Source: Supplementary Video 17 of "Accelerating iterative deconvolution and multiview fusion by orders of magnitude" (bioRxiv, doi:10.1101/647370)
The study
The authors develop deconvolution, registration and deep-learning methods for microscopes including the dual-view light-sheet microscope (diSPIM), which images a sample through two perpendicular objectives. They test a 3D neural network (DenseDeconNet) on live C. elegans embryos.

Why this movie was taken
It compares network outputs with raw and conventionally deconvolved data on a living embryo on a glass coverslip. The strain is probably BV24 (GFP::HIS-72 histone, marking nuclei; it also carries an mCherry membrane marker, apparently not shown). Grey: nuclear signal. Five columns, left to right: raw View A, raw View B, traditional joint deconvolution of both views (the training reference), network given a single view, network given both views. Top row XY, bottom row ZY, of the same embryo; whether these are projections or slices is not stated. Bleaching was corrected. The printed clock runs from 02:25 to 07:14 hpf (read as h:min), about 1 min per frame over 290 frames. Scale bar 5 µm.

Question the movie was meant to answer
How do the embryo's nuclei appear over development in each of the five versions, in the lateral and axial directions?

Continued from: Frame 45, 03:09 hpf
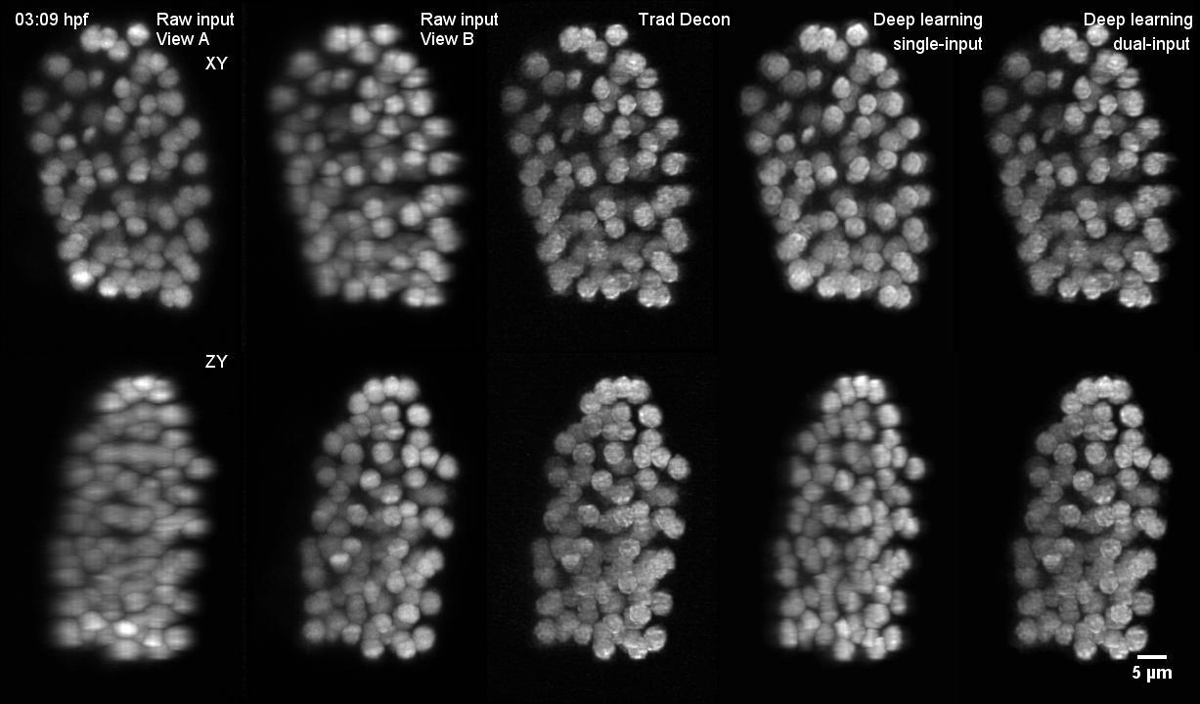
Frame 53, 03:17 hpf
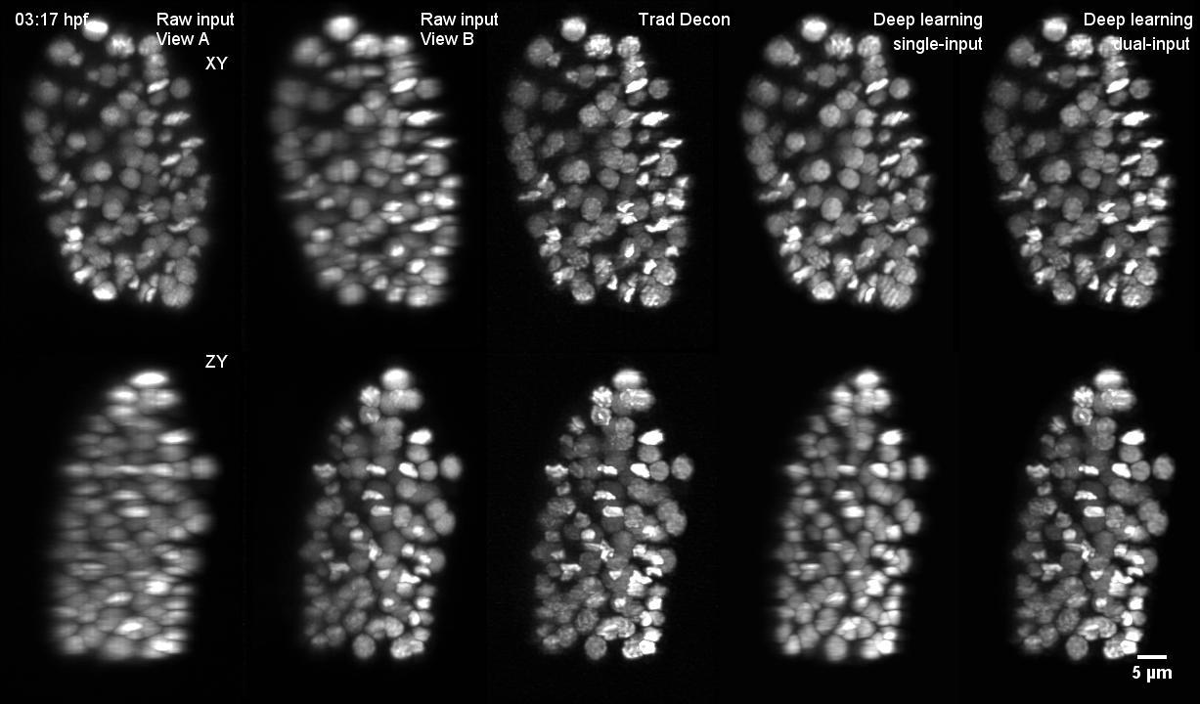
The embryo enters its broadest mitotic round so far, about 35 minutes after the previous large one. Entry begins with a few scattered cells: the nucleus already faintly speckled at 03:09 is clearly speckled at 03:10, in raw View B as well, and holds separate threads by 03:11, so it was in early prophase. More nuclei are threaded by 03:12, by 03:14 several have formed plates, and by 03:16 dense plates crowd the flank. At 03:17 one half already contains smaller paired bars and clumps, probably anaphase sisters, while nuclei near the opposite pole are still threaded. The flank's repeat suggests the same fast-cycling cohort, probably AB-derived, returning to mitosis.

The large, superficial daughters born around 03:00 mostly stay round and smooth, as expected if they have just begun a new cycle.

Many flank plates lie across the embryo's long axis in both XY and ZY, so their spindles probably point along it; in other work, anteroposterior divisions predominate at this stage. Axially, single input blurs the late threads into smooth nuclei, whereas dual input and raw View B show them.

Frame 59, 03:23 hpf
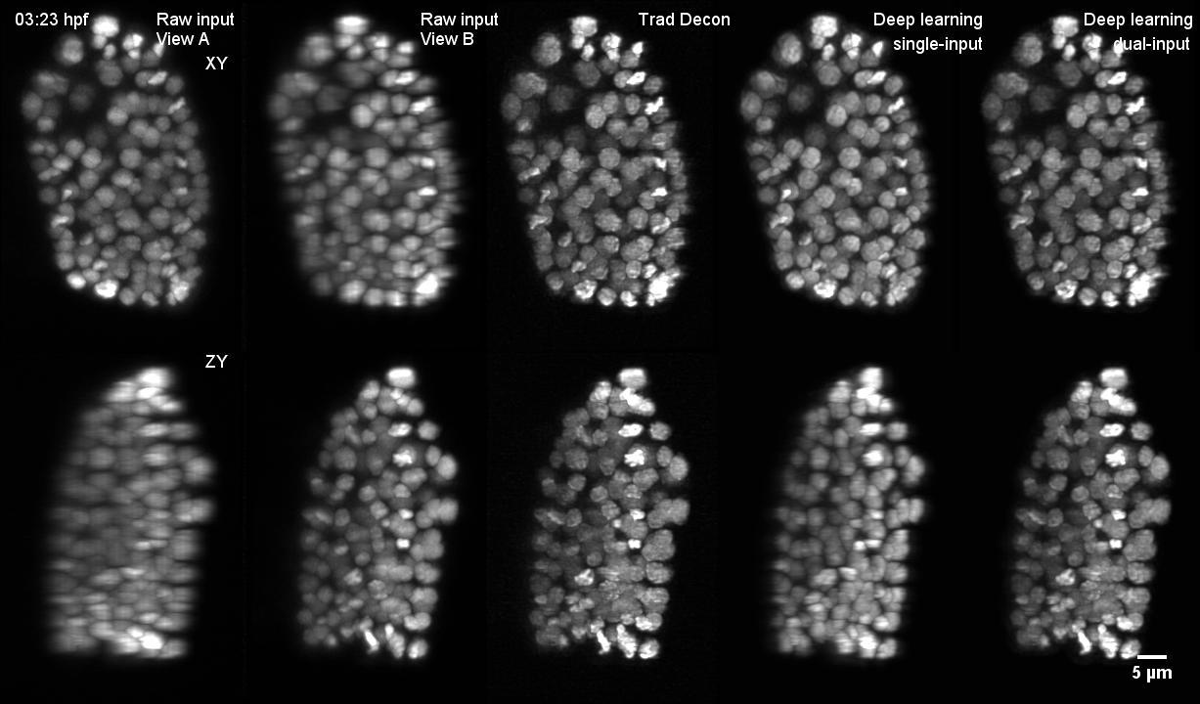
The embryo's broad round of mitosis passes from division to nuclear rebuilding, leaving many more, smaller nuclei in the same volume. Flank cells lead: their plates give way to paired bars and clumps by 03:19, which round up over 03:20–03:22, and by 03:23 most are smooth. As in earlier rounds, exit takes only a few minutes.

Cells at one pole again run late. The threaded nuclei there compact by 03:18–03:19, form bars by 03:20 and are separate, still dense masses by 03:22–03:23. Their bars lie more nearly along the embryo's long axis, so these spindles probably point across it, unlike many on the flank.

A few stragglers are only now dividing. Two neighbours below that pole become threaded in succession, and by 03:23 one holds a plate and the other a ragged clump, probably prometaphase. Dense bars at the opposite pole are probably plates or separating sisters. Large superficial daughters stay in interphase. Axially, single input smooths the second straggler's threads at 03:22, while dual input keeps its ragged outline at 03:23.

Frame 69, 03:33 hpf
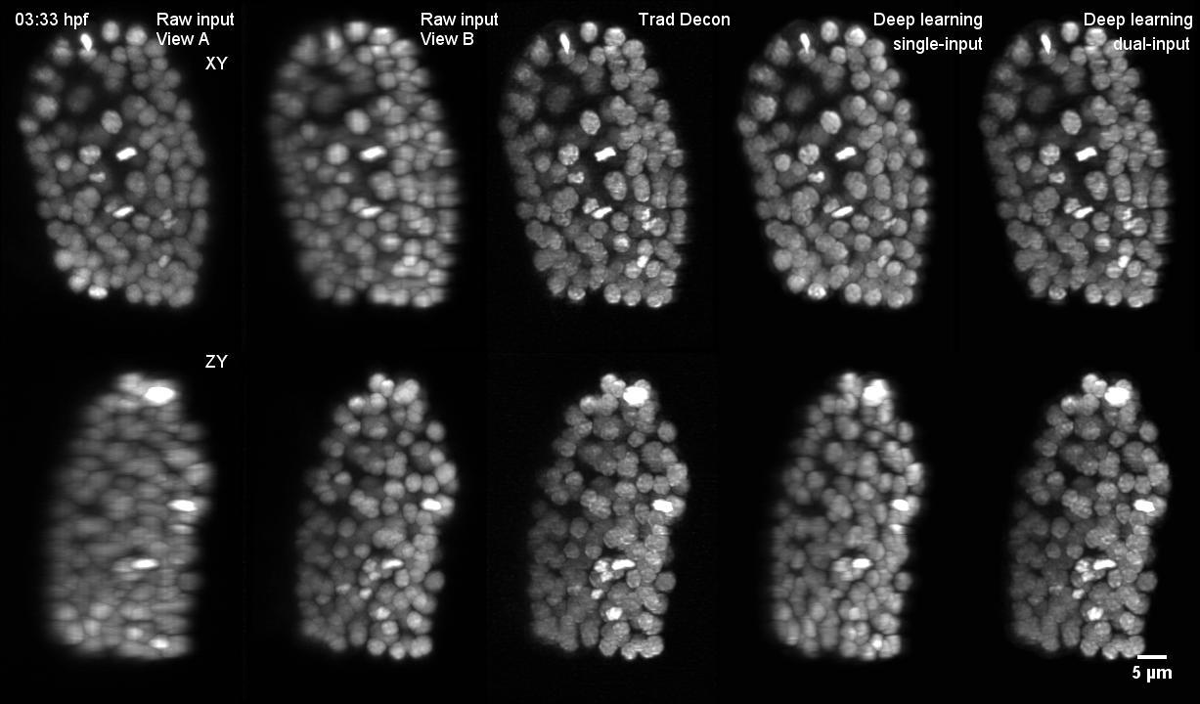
The broad round closes, and mitosis returns to individual cells on and near the exposed surface. At the pole opposite the late group, a ragged clump seen at 03:23 was probably prometaphase: it is a plate by 03:25 and two bars by 03:26, then rounds up. The fast-cycling flank cells stay mostly smooth, again in interphase.

Around mid-embryo, one surface cell is threaded at 03:28, forms a plate by 03:30 and has separate sister masses by 03:31. A larger neighbour, threaded at 03:30–03:31, has a plate by 03:33, while the nucleus beside it is grainy, probably next. A cell near one pole also holds a plate, edge-on in XY but broad in ZY, again suggesting a spindle parallel to the surface. Some may be daughters of the surface cohort from about 03:00, cycling again after roughly 30 minutes, but lineage is not traced.

At 03:33 single input nearly loses dividing chromatin on the flank that is faint in View A, whereas dual input keeps it.

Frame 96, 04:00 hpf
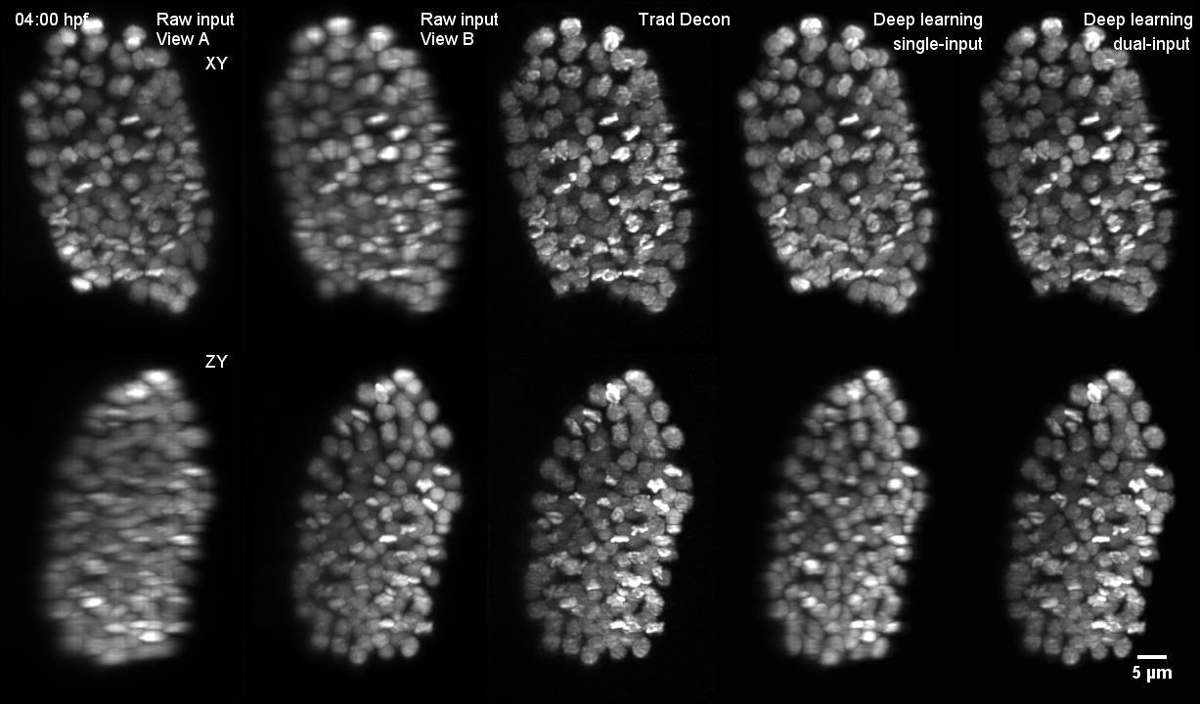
The embryo finishes its scattered surface divisions, pauses, and then enters another broad mitotic round that spans most of the body. Individual cells on and near the exposed surface hold plates at 03:37 and compact, separated sister masses by 03:42. By 03:47 nearly all nuclei are in interphase. A few condense by 03:51, several plates appear at mid-embryo by 03:55, and by 04:00 plates and paired bars crowd most of the flank and the far end. Condensed chromatin is still increasing at 04:00, so the round has not yet peaked.

The previous broad round peaked at about 03:17, already 43 minutes earlier, against about 34 minutes between the two before it. If this is the same cohort, its cycle is lengthening, as known for AB descendants in other work. Most bars again lie across the long axis, so spindles probably point along it. Cells near one pole mostly remain in interphase, though one nucleus is ragged, probably late in starting.

Axially, single input smooths many plates into ovals; dual input keeps them distinct.

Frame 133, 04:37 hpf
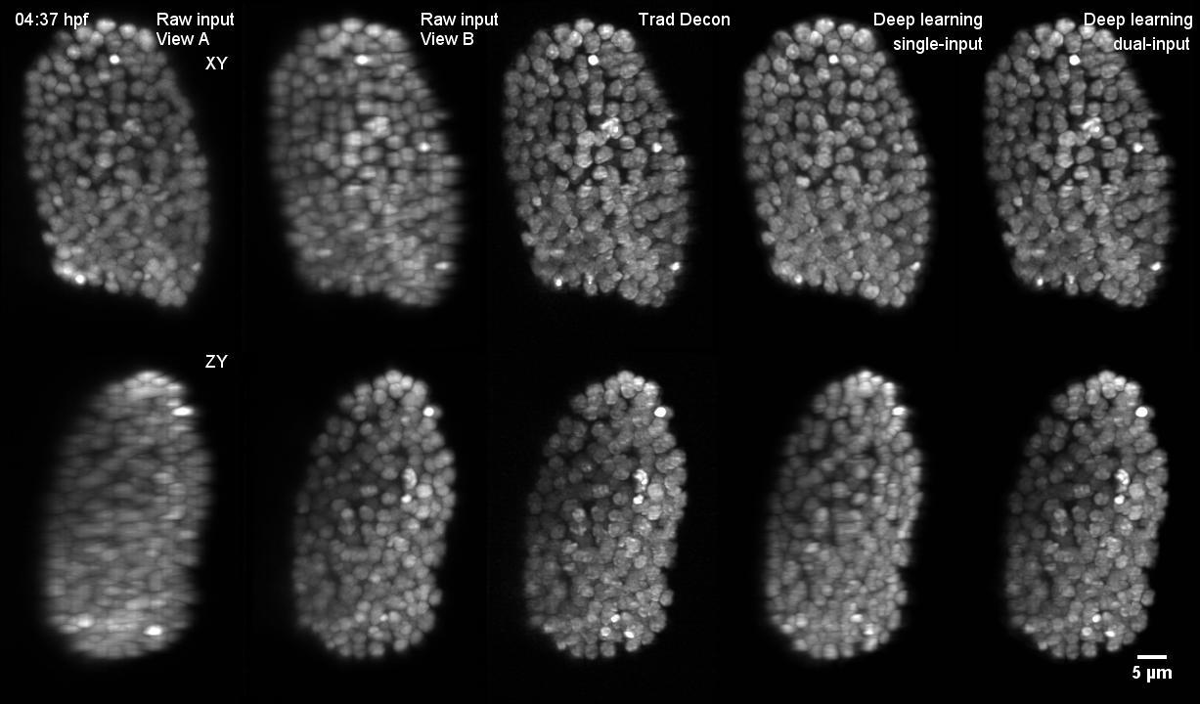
The embryo completes its broad mitotic round and enters a mostly interphase state, with many more, smaller nuclei packed into a still ovoid body. Condensed chromatin peaks at about 04:03, some 46 minutes after the previous peak. The cells at the late pole do divide, confirming that its ragged nucleus was a late starter: dense clumps and bars fill that end by 04:06, while much of the flank is already rounding up. Paired masses persist at the opposite end at 04:12, a few plates remain at 04:19, and by 04:25 nearly all nuclei are smooth.

At least one cell probably dies meanwhile. A bright body near mid-embryo, about 2 µm across, is present from about 04:12 and becomes intensely bright and round by 04:17–04:19. It stays almost in place, shrinks to about 1 µm by 04:34 and is gone a few minutes later. That is far longer than a plate or bar has lasted here, no sisters separate from it, and shrinkage then loss fit a pyknotic nucleus that is engulfed and degraded. In other work, the main embryonic wave of programmed death begins around this age. Several more compact bodies are scattered by 04:37. A clumpy mid-embryo group may still be dividing.

Single input loses a compact body near one flank at 04:37 that View B and dual input show.

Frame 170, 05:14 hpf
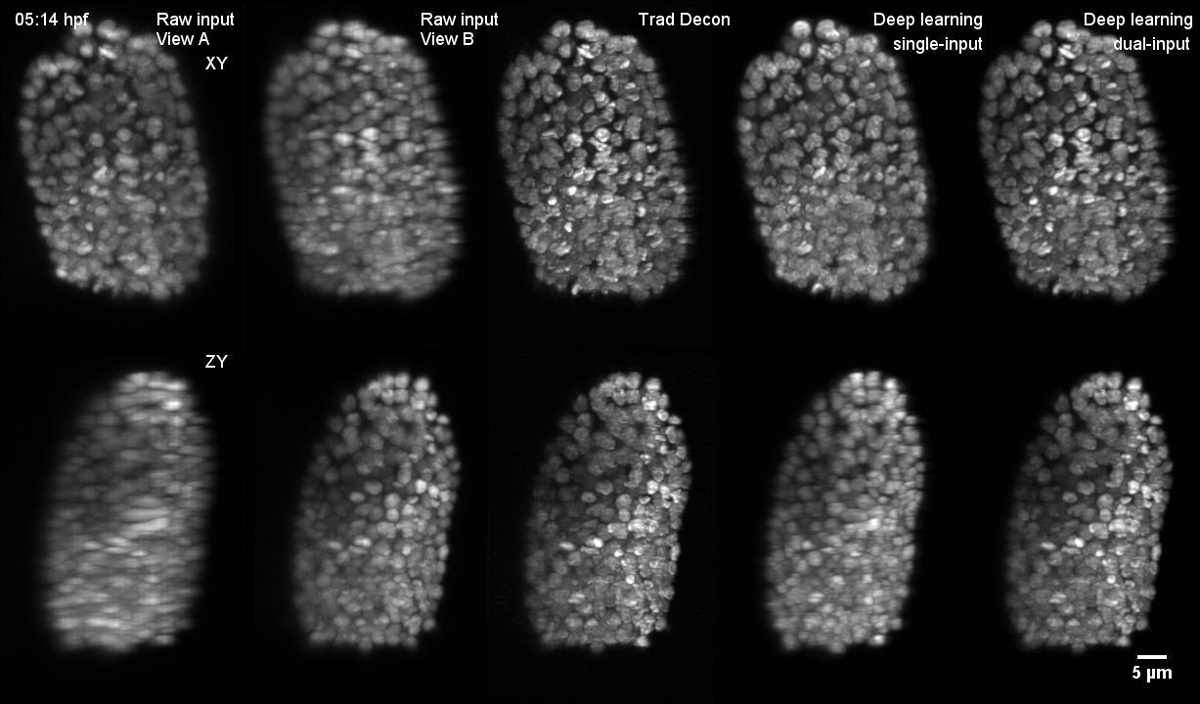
The embryo passes from a quiet, mostly interphase period into a more active state, still without elongating. The clumpy mid-embryo group from 04:37 has smoothed by 04:43, so those cells were probably dividing. Other compact bodies persist: one deeper at mid-embryo stays about 1.5 µm across and bright from 04:37 to 04:53 without splitting, then vanishes by 04:55. That outlasts any metaphase here and strengthens the case for apoptosis.

At 04:55 one cell near the exposed surface holds an exceptionally bright plate, a thin bar in XY but a disc in ZY, so its spindle lies across the long axis, parallel to the surface. By 04:57 it has divided into two sister masses about 4 µm apart, one on each side. They round up by about 05:02 and, followed minute by minute, stay side by side and brighter than most neighbours through 05:14.

Many short bars and uneven nuclei then appear, first in one half and by 05:08–05:14 also at mid-embryo and along the exposed surface. They probably mark another, less synchronous division round, peaking at about 05:10–05:12, 67–69 minutes after the last, though motion between views could add streaks. Small nuclei crowd that half while the other stays looser, perhaps reflecting regional tissue differences. Single input softens many of the bright bars axially.

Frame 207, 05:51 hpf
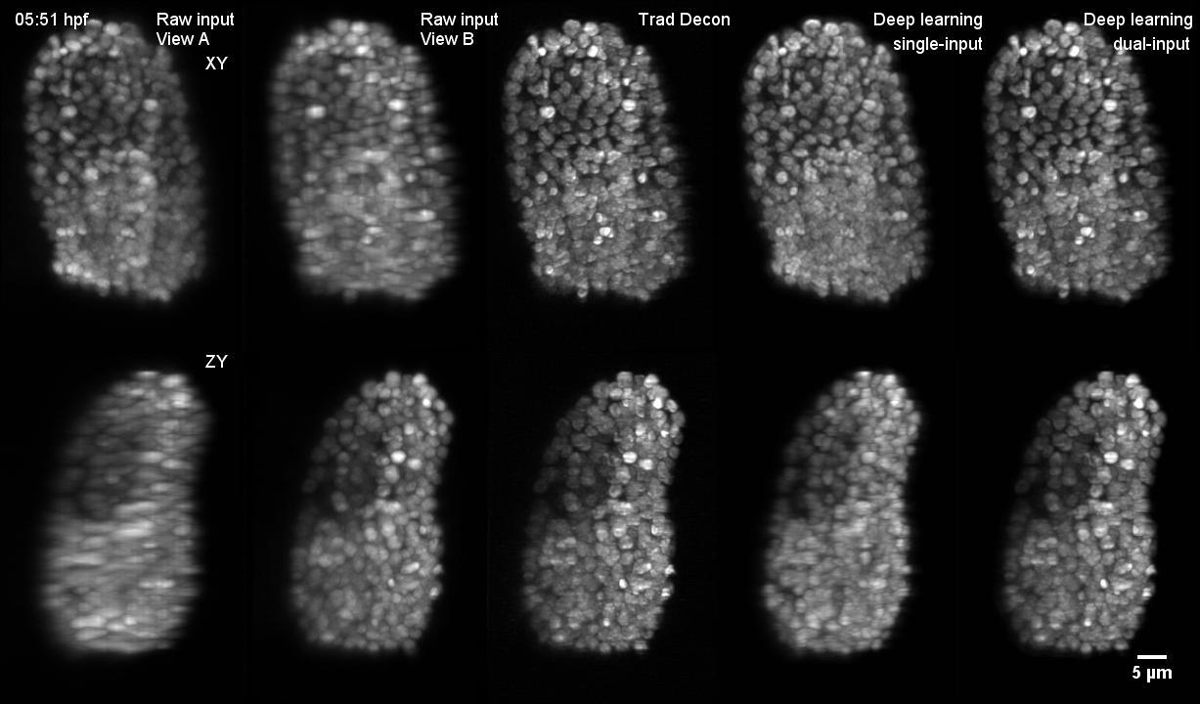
The embryo ends its last conspicuous division round and begins to take shape. The short bars of 05:14 are already past their peak; a few bright chromatin masses remain at mid-embryo at 05:20, and most give way to smooth nuclei by 05:26–05:33, confirming mitosis for many of them.

In ZY, the exposed side straightens by 05:39 and is slightly indented near mid-length by 05:45–05:51. This is probably the onset of bending into the bean shape. In other work, it accompanies epidermal enclosure at about this age, before actomyosin-driven elongation, though no epidermal marker is shown. The regional contrast sharpens: one half packs tightly with small nuclei, perhaps future head neurons, while the other stays looser.

The two bright sisters born at 04:57 in the looser half now move apart across the body. Their spacing grows from about 6 µm at 05:27 to 8 µm at 05:33, 12 µm at 05:39 and nearly 15 µm at 05:51, so they probably form a left–right pair, migrating or carried by neighbours. Their smooth roundness argues against apoptosis, whereas compact bodies persisting in the dense half since about 05:39 remain candidates. At 05:51, single input nearly loses the bright pair axially; dual input keeps it.

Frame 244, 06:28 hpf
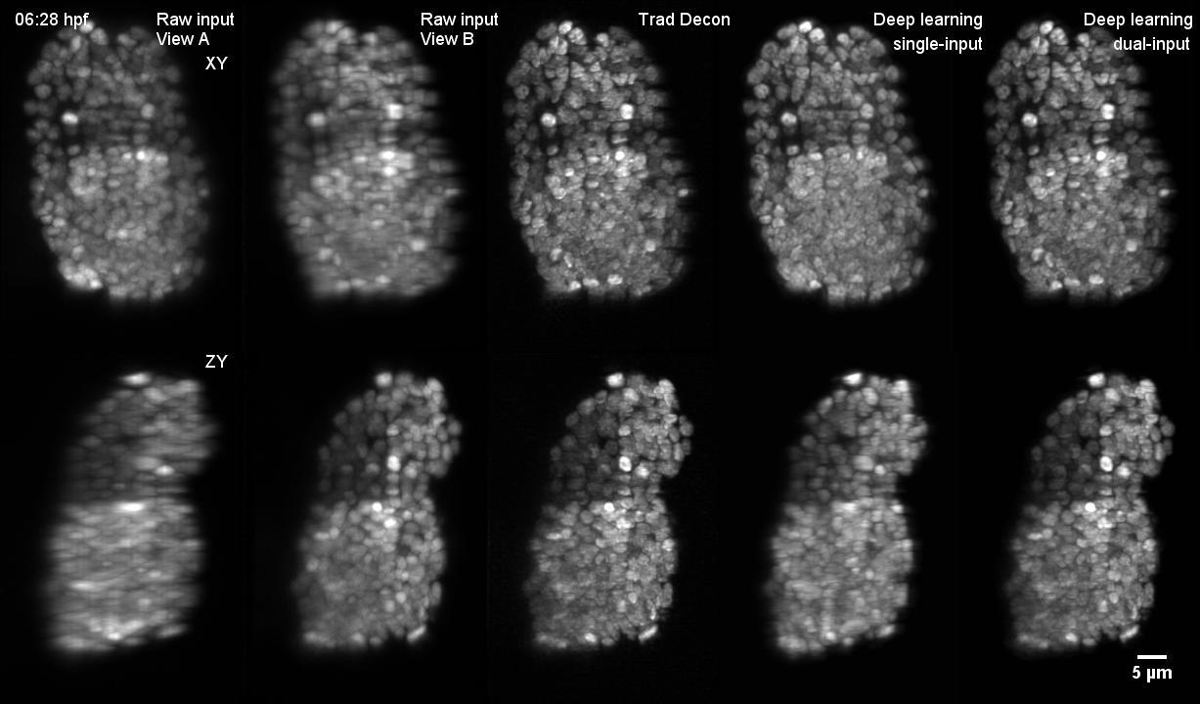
The embryo bends from a bean into roughly a comma shape. In ZY, the shallow indentation on the exposed side is a distinct notch by 06:03 and deepens to 06:28, so the looser half bulges beyond it. The embryo's overall span barely changes, so this is bending within the eggshell rather than obvious lengthening. In other work, elongation begins at about this stage as epidermal actomyosin squeezes the body. If that holds here, the notch is the ventral bend, the dense half the future head and the looser half the trunk and tail.

The head–trunk boundary sharpens too: by 06:09 a curved row of nuclei edges the dense half, and a sparse band separates the halves by 06:28. Flattened nuclei at both ends are probably stretched epidermis.

No broad mitotic round appears. The bright sisters do not divide. They reach their widest spacing, about 16 µm, at 05:57–06:09 and are slightly closer, about 14 µm, by 06:28, so their separation has finished and the trunk between them may be starting to narrow. Axially, single input dims the pair, whereas dual input retains it.

